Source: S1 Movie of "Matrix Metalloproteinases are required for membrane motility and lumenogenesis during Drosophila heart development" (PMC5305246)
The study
The authors image the embryonic heart of Drosophila in wildtype embryos, in mmp1, mmp2 and double mutants, and in embryos with altered Mmp or Mmp-inhibitor levels. They ask what these extracellular-matrix-cutting enzymes do while the heart is built from two rows of cardioblasts, one on each side of the dorsal midline.

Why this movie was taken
It is the wildtype reference for matching movies of the mutants. The live embryo carries a Viking-GFP gene trap, so green reports Collagen IV (Viking), a component of the extracellular matrix. There is no separate marker for cell bodies or nuclei. Embryonic hemocytes are also present in the field. Single panel, posterior of the heart to the right. Each frame is a projection of a 20–30 µm confocal stack with 1 µm steps, taken every minute for about 30 min; the clock runs from 0 to 29 min. Scale bar 25 µm.

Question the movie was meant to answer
Where is Collagen IV found around the cardioblasts in a normal embryo, and how does its arrangement change, if at all, over the period filmed?

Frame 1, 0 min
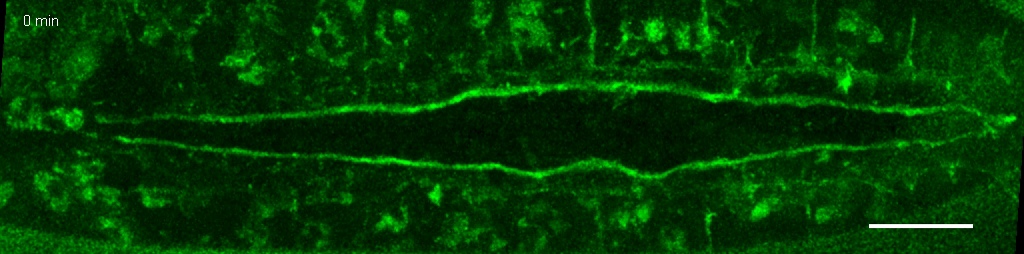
The embryonic heart is being assembled from two rows of cardioblasts, which move toward the dorsal midline, meet their contralateral partners and enclose a lumen. In other work, hemocytes and fat body supply much of the embryo's Collagen IV, which assembles with laminin and other proteins into a matrix that supports and polarises cells. Mmps can cut this matrix, so this wildtype embryo sets the reference for where Viking-GFP sits and how it changes when Mmp activity is normal.

At 0 min the two rows are still apart. Collagen IV already lines each as a nearly continuous tract, and the tracts lie about 20 µm apart mid-heart but converge toward both ends. The Viking-poor space between them is probably covered by amnioserosa. Fainter, broken Viking lies about one cell width lateral to parts of the tracts, so the bright tract probably marks the cardioblasts' midline-facing side; without a cell marker, a basal position cannot be excluded. The tracts bend locally, suggesting that the rows do not advance as perfectly straight fronts.

Flanking the rows, rounded, granular Viking-rich cells, including a ring-like one near the anterior end, are probably hemocytes carrying collagen. Thin transverse strands at intervals may be matrix along muscles or segment borders.

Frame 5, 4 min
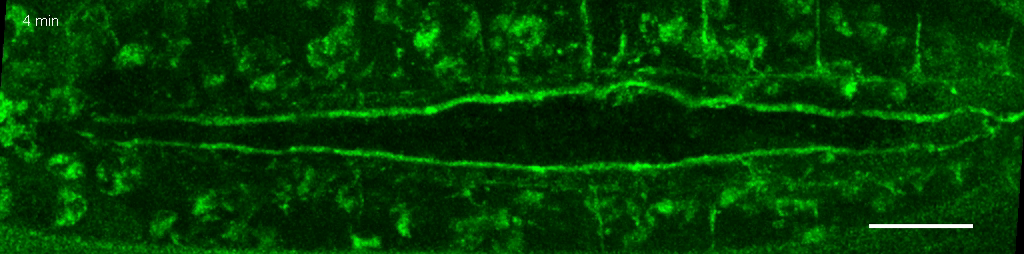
The two cardioblast rows are closing on the midline and carrying their Collagen IV with them. Over 4 min the gap narrows by roughly 2 µm along the anterior and middle heart and by about 1 µm posteriorly, an average of 0.5 µm/min, while the Viking tracts stay nearly continuous. The matrix therefore moves with the row rather than being stripped away, although GFP alone cannot show whether Mmps are remodelling it locally.

The advance is uneven. One row loses its two outward bends and is almost straight by 4 min, whereas the opposite row keeps an outward peak just posterior to the middle, where it lags. Fine Viking lacework lies just inside that peak. Uneven pull from the amnioserosa or epidermis, or local tethering, could explain the lag.

The granular cells near the anterior end shift by several micrometres and change shape from minute to minute, which supports calling them motile hemocytes. Their dark centres are probably nuclei or phagocytic vacuoles. The transverse strands largely hold their positions, as expected of anchored matrix. None of this shows hemocytes depositing collagen on the rows.

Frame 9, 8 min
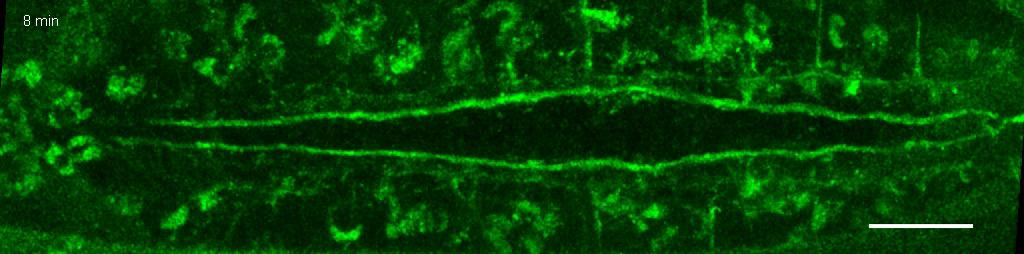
The cardioblast rows are still approaching, but more slowly. The gap narrows by only about 1 µm over these 4 min, with the gain spread along most of the heart: slightly more in its anterior half and least in the posterior half. The outward peak flattens, while the opposite row bulges inward briefly at 6–7 min and then largely relaxes. In other work, cardioblasts step forward and backward with a period of 1 to 2 min as myosin waves pass, and an actin cable at their trailing edge turns this into net advance (PMC13227416). Such stepping could produce these reversible bends, although frames a minute apart are too sparse to follow it; uneven pulling or adhesion is the alternative. The Viking tracts bend with the rows and stay nearly continuous along most of their length, so Collagen IV remains closely associated with them.

Hemocytes are much faster. Near the anterior end, two granular cells move about 7 µm toward the midline, roughly 2 µm/min, and others there change between compact, ring and two-lobed shapes, consistent with active migration. The tract tips there fade, perhaps through tilting out of the imaged depth; matrix cutting cannot be inferred. No hemocyte visibly adds Viking to the tracts.

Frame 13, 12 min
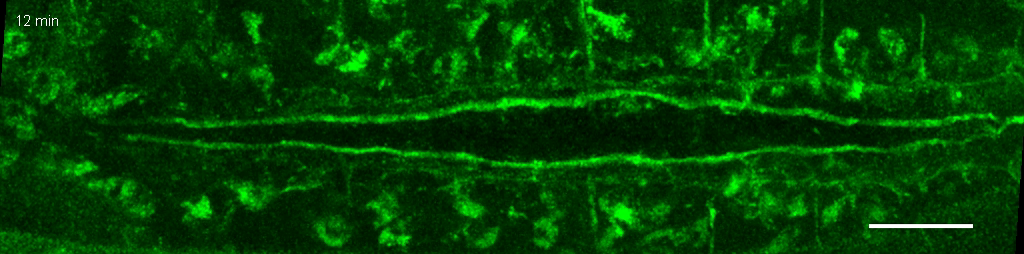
The cardioblast rows keep closing at about 0.3 µm/min. The widest gap narrows from about 19 to 16 µm, and the posterior gap, which hardly changed earlier, now closes by about 1 µm. One row still bows outward just posterior to mid-heart, though less sharply, so laggards seem to be drawn in as the fronts straighten. Collagen IV stays as a nearly continuous lining on each moving row, with no lasting break or stripping. Probably the matrix is carried along and adjusted locally, but uniform Viking signal cannot reveal turnover.

Hemocytes reverse course: two that lay near the midline at the anterior end move posteriorly and away from it. The leading one covers about 14 µm, most of it by 10 min, then becomes elongated. On the other side, a compact cell stretches beside the row's anterior tip. This looks like patrolling or guided migration past the heart; no collagen transfer is visible. The tract there is faintly traceable farther forward, which favours a depth effect over matrix loss.

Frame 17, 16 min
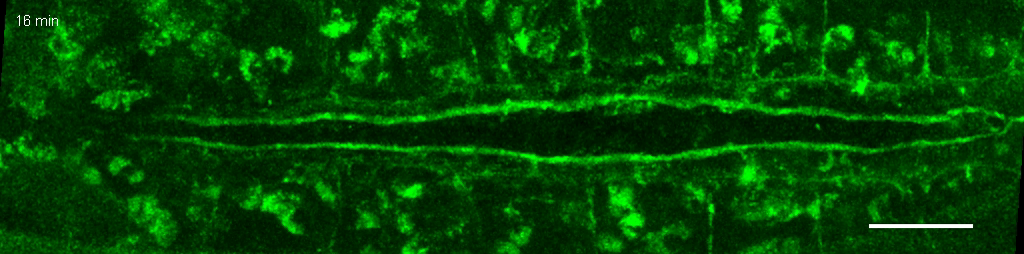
The cardioblast rows are still closing, but progress is now concentrated where they lag most: the widest gap, just posterior to mid-heart, narrows by about 2 µm, and mid-heart by as much, while the gaps nearer both ends show no clear closure. Steady zippering inward from the ends would predict the opposite, so the wide middle is probably being pulled in and straightened.

One row again bulges inward at mid-heart, peaks at 13–14 min and relaxes by 16 min. Recurrence of this reversible bending fits fluctuating tension, cyclic stepping or short-lived contacts, although the forces are not visible. The fine Viking lacework just inside the facing row's outward peak is still there at every minute, so it is a lasting structure: matrix seen obliquely or a thin collagen-bearing process. Collagen IV otherwise stays continuous and bends with the row, so its lining tolerates deformation without visible rupture. The lateral layer persists too, and in the posterior heart, where it runs about 8 µm outside the tract, it is slowly becoming brighter.

Anteriorly, the elongated hemocyte-like signal beside one row separates into two parts, then becomes compact. It stays near the tip without visibly delivering collagen.

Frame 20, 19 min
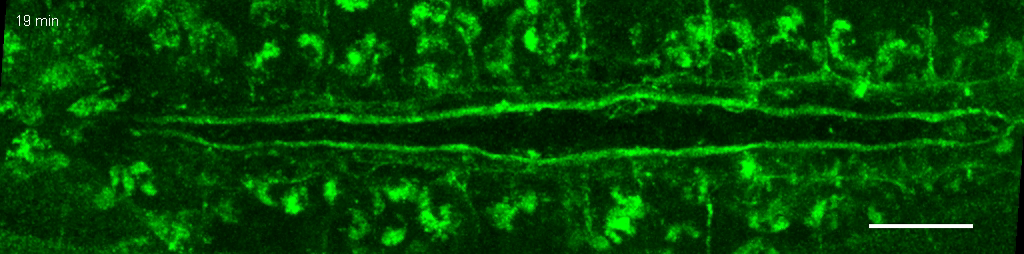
The cardioblast rows now come close at the front of the heart. Between 16 and 17 min the anterior end of one row swings inward, taking its gap over about 10 µm of length from roughly 5 to under 3 µm, where it stays. This could be the first stretch to approach contact, by zippering or a quick pull; a tilt that brings another depth into the projection could exaggerate the jump. Elsewhere little closes. Just posterior to mid-heart the gap fluctuates by 1 µm or more between minutes and ends about 1 µm narrower, and the posterior gap is unchanged. Collagen IV follows these bends as a continuous lining.

The opposite row keeps its Viking lacework just inside the outward peak. Farther back, a branched transverse strand joins that row's tract through the lateral layer, and a strand at the same level reaches the facing row, as both have done since the first minutes. Paired links that persist fit segmental matrix tethers better than passing hemocyte processes.

The hemocyte beside the anterior tip now leaves it, migrating anteriorly about 5 µm (just under 2 µm/min) with a tapered leading end. Its departure favours transient patrolling over stable attachment to the heart, and the nearby tract shows no obvious gain in Viking.

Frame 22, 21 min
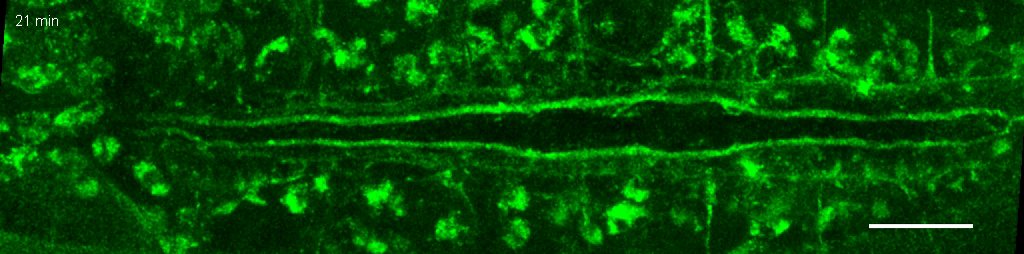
The cardioblast rows gain ground locally. At mid-heart, the row that bowed outward there moves inward over both minutes, narrowing the gap by 1 to 2.5 µm. Slightly farther back, the same row bulges inward and its next stretch dips outward, so the gap at the dip widens by over 1 µm. The row is probably behaving as a linked strip, with local advances bending its neighbours. The gaps toward both ends narrow by under 1 µm, and the foremost stretch stays within about 3 µm. Collagen IV follows every bend without a visible break, and the fine lacework persists inside the opposite tract.

Two clustered hemocytes near the anterior tip part. The two-lobed one moves about 8 µm anteriorly and toward the midline at an even pace, while its partner stays near its starting place. The hemocyte that left the tip continues anteriorly about 4 µm. This fits independent migration around the heart rather than bulk tissue flow; no collagen delivery is visible.

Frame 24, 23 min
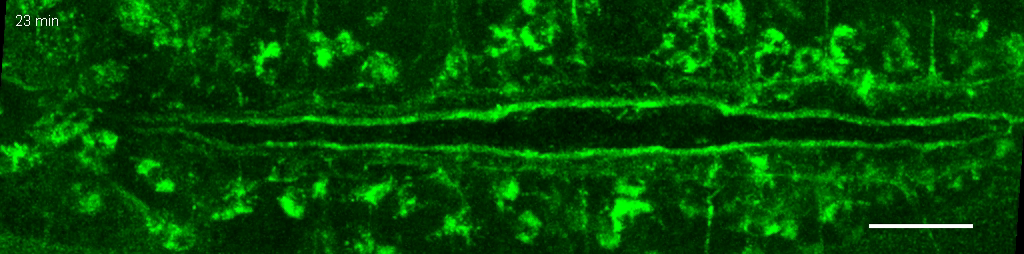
The cardioblast rows remain flexible and advance unevenly. One row moves inward about 1 µm at mid-heart in the second minute and bends sharply where it joins the stretch that still lags, but the facing row slips back by a similar amount, so the gap there does not close. At the other edge of this outward arch, a notch disappears at 22 min and re-forms by 23 min. The arch spans about 50 µm, so a group of cardioblasts may be held back by lower tension or local tethering; neither is visible. The facing row smooths its earlier bulge and dip, narrowing the gap behind mid-heart by 1 to 2 µm. Collagen IV follows these kinks without a visible break; the lacework inside the arch is still present but weakening.

A granular hemocyte lateral to the row travels about 7 µm anteriorly, while its neighbour extends a tapered signal toward the faint lateral Viking layer, perhaps probing it. The two-lobed hemocyte that had been moving toward the midline stalls, as expected of stop-and-go migration. No collagen transfer is visible.

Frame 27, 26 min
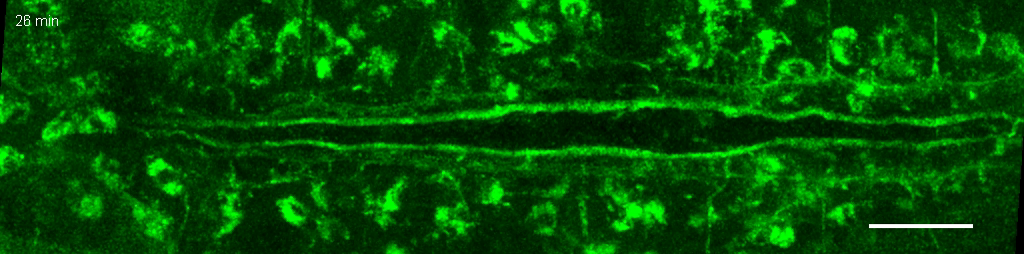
The cardioblast row that was kinked behind mid-heart is smoothing out, which fits a linked strip spreading a local advance to its neighbours. The front of its outward arch moves inward, turning the sharp step into a gentle slope and narrowing the gap there by about 1.5 µm. The rear of the arch bows outward at 25 min, widening its gap by up to 2 µm, then relaxes by 26 min, probably because of fluctuating tension. The anterior gap barely changes. Collagen IV follows both movements without a visible break; the inner lacework fades by 26 min, perhaps from a depth change.

The two-lobed hemocyte ends its stall, moving about 5 µm across the midline, fastest in the last minute, while its elongated neighbour compacts and comes to abut it. Beside the posterior heart, a ring-shaped hemocyte flattens along the lateral Viking layer, possibly spreading on matrix. A compact Viking-rich body near the arch's front brightens at 25 min without touching the tract, so collagen delivery is not shown.

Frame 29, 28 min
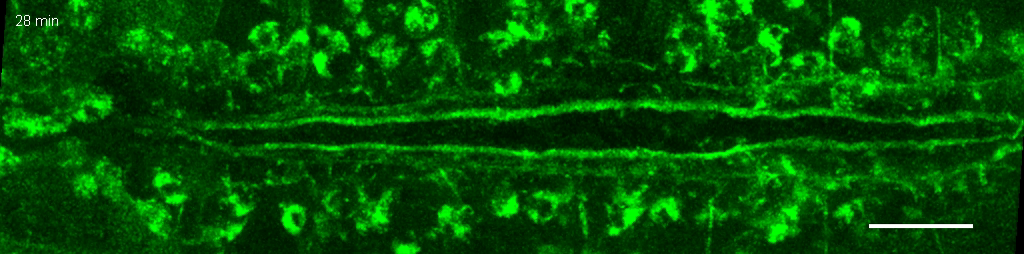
The lagging cardioblast row is still being straightened, one stretch at a time. At the front of its outward arch it moves inward about 1 µm, narrowing the gap there by about 1.5 µm, mostly in the first minute, and turns the remaining step into a gentle ramp. The rear eases inward by under 1 µm in the second minute, and the anterior gap is essentially unchanged. The rows stay about 12 µm apart at their widest, so they have not met there. Collagen IV still follows both rows without a visible break.

The compact body beside the arch enlarges into a lobed, nearly ring-like form and shifts away from the tract, so it is probably a hemocyte, not a matrix deposit. Farther back, granular Viking extends from the lateral layer to the tract; a hemocyte process or a matrix tether would fit, and transfer is not shown.

Near the anterior end, a rounded hemocyte migrates about 5 µm toward the midline and comes to abut its stationary neighbour. The elongated one meets another arriving cell, their signals merging into one strip, probably contact rather than fusion.

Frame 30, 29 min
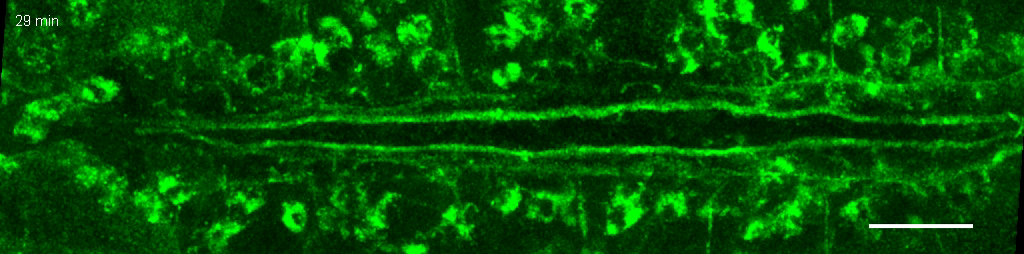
The cardioblast rows end the movie apart along most of the heart and still adjusting locally. In this minute the gap narrows by roughly 1 µm at and behind mid-heart, with the front of the outward arch easing inward by about 1 µm; the anterior and posterior gaps hold. The foremost stretch is only 2 to 3 µm wide, and one of its two tracts is now faint, so contact there cannot be told from a change of depth. Viking tracts otherwise remain nearly continuous.

Hemocytes again move independently. Near the anterior end, the merged strip resolves into two lobed bodies that still touch, supporting contact rather than fusion. The adjacent ring-shaped cell shifts about 4 µm away from the midline, while a rounded cell on the other side moves 2 to 4 µm toward it. The lobed body beside the arch moves about 2 µm farther from its tract, strengthening its identification as a hemocyte.

Over 29 min, Collagen IV therefore stays along the rows as they approach and bend, without visible stripping, while signal in the lateral layers and hemocytes has risen gradually. Turnover, Mmp cutting and hemocyte delivery remain unresolved.

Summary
Two rows of cardioblasts converge on the dorsal midline to build the heart tube, carrying a Collagen IV-containing matrix with them. At 0 min Viking-GFP already lines each row as a nearly continuous tract. The rows lie about 21 µm apart mid-heart and closer toward both ends. Averaged along most of the heart, the gap falls from about 14 to 8 µm, closing at 0.5 µm/min at first and 0.1 µm/min at the end. This decay, roughly 1.3 per hour, resembles the luminal closure rate measured in other wildtype embryos (PMC13227416). The anterior and middle gaps fall by 40 to 50%, the posterior gap by about a third, and the widest gap ends at 11 to 12 µm. At the front, the rows come within 3 µm between 16 and 17 min; actual contact is not resolved. The rows bend and relax reversibly (bulges at 6–7 and 13–14 min, an outward arch at 23–26 min), as flexible, linked strips would, although the movie does not show forces. Granular Viking-rich cells, probably hemocytes, migrate at about 2 µm/min, stopping, reversing and changing shape independently of the rows. Their signal and that of a lateral Viking layer rise gradually.

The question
The movie answers this partly. Collagen IV lines each row continuously, probably on its midline-facing (apical) side, with a weaker, broken layer lateral to it (0, 12 min). In the posterior heart that layer lies about 8 µm outside the tract. In the paper's wildtype movie with a nuclear marker, this is the distance from the leading edge to the space between cardioblasts and the next row of nuclei, probably pericardial cells, so the layer is probably basal. Without a cell marker here, this remains an inference. The main change is in position: the tracts approach, bend and straighten with the rows, without visible stripping (0, 12, 19, 26, 29 min). The tracts brighten only slightly, by roughly 5 to 20%, whereas the posterior lateral layer gains about a third or more over the movie, which could mean accumulation or changing depth. Lumen closure is not reached, so the final arrangement is not shown. Turnover and Mmp cutting cannot be read from this signal, and mutant effects require the matching movies.

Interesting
1. The two rows differ: one keeps an outward arch while the other straightens by 4 min. Local tethering or uneven pull from amnioserosa or epidermis could explain this. Cardioblasts are also known to step forward and back every 1 to 2 min (PMC13227416), too fast for frames a minute apart. The lag is clear; its cause is a guess. Faster imaging of more embryos and laser-cutting beside the arch would test whether it recurs and what holds it.

2. The lateral Viking layer and the hemocytes brighten steadily throughout, far more than the tracts, while tissue beside the posterior heart stays level. In other work hemocytes deposit Collagen IV locally and its expression rises toward hatching (PMC5714436), so a real gain is plausible. I am only moderately sure, because epidermis at one edge fades meanwhile, a sign of changing depth. Cross-sections with cardioblast and pericardial markers, plus Viking photobleaching, would separate these.

3. Transverse strands, about 27 µm apart on one side, join the posterior lateral layer at flared junctions, and one paired, branched strand reaches the tract on both sides from the first minutes (0–5, 19 min). They resemble alary muscles, which attach to the heart segmentally through delta-shaped ends and detach in Collagen IV mutants (PMC4068974). The spacing is fairly clear, but their identity and load are unknown here. Muscle co-labelling and severing single strands would test this.

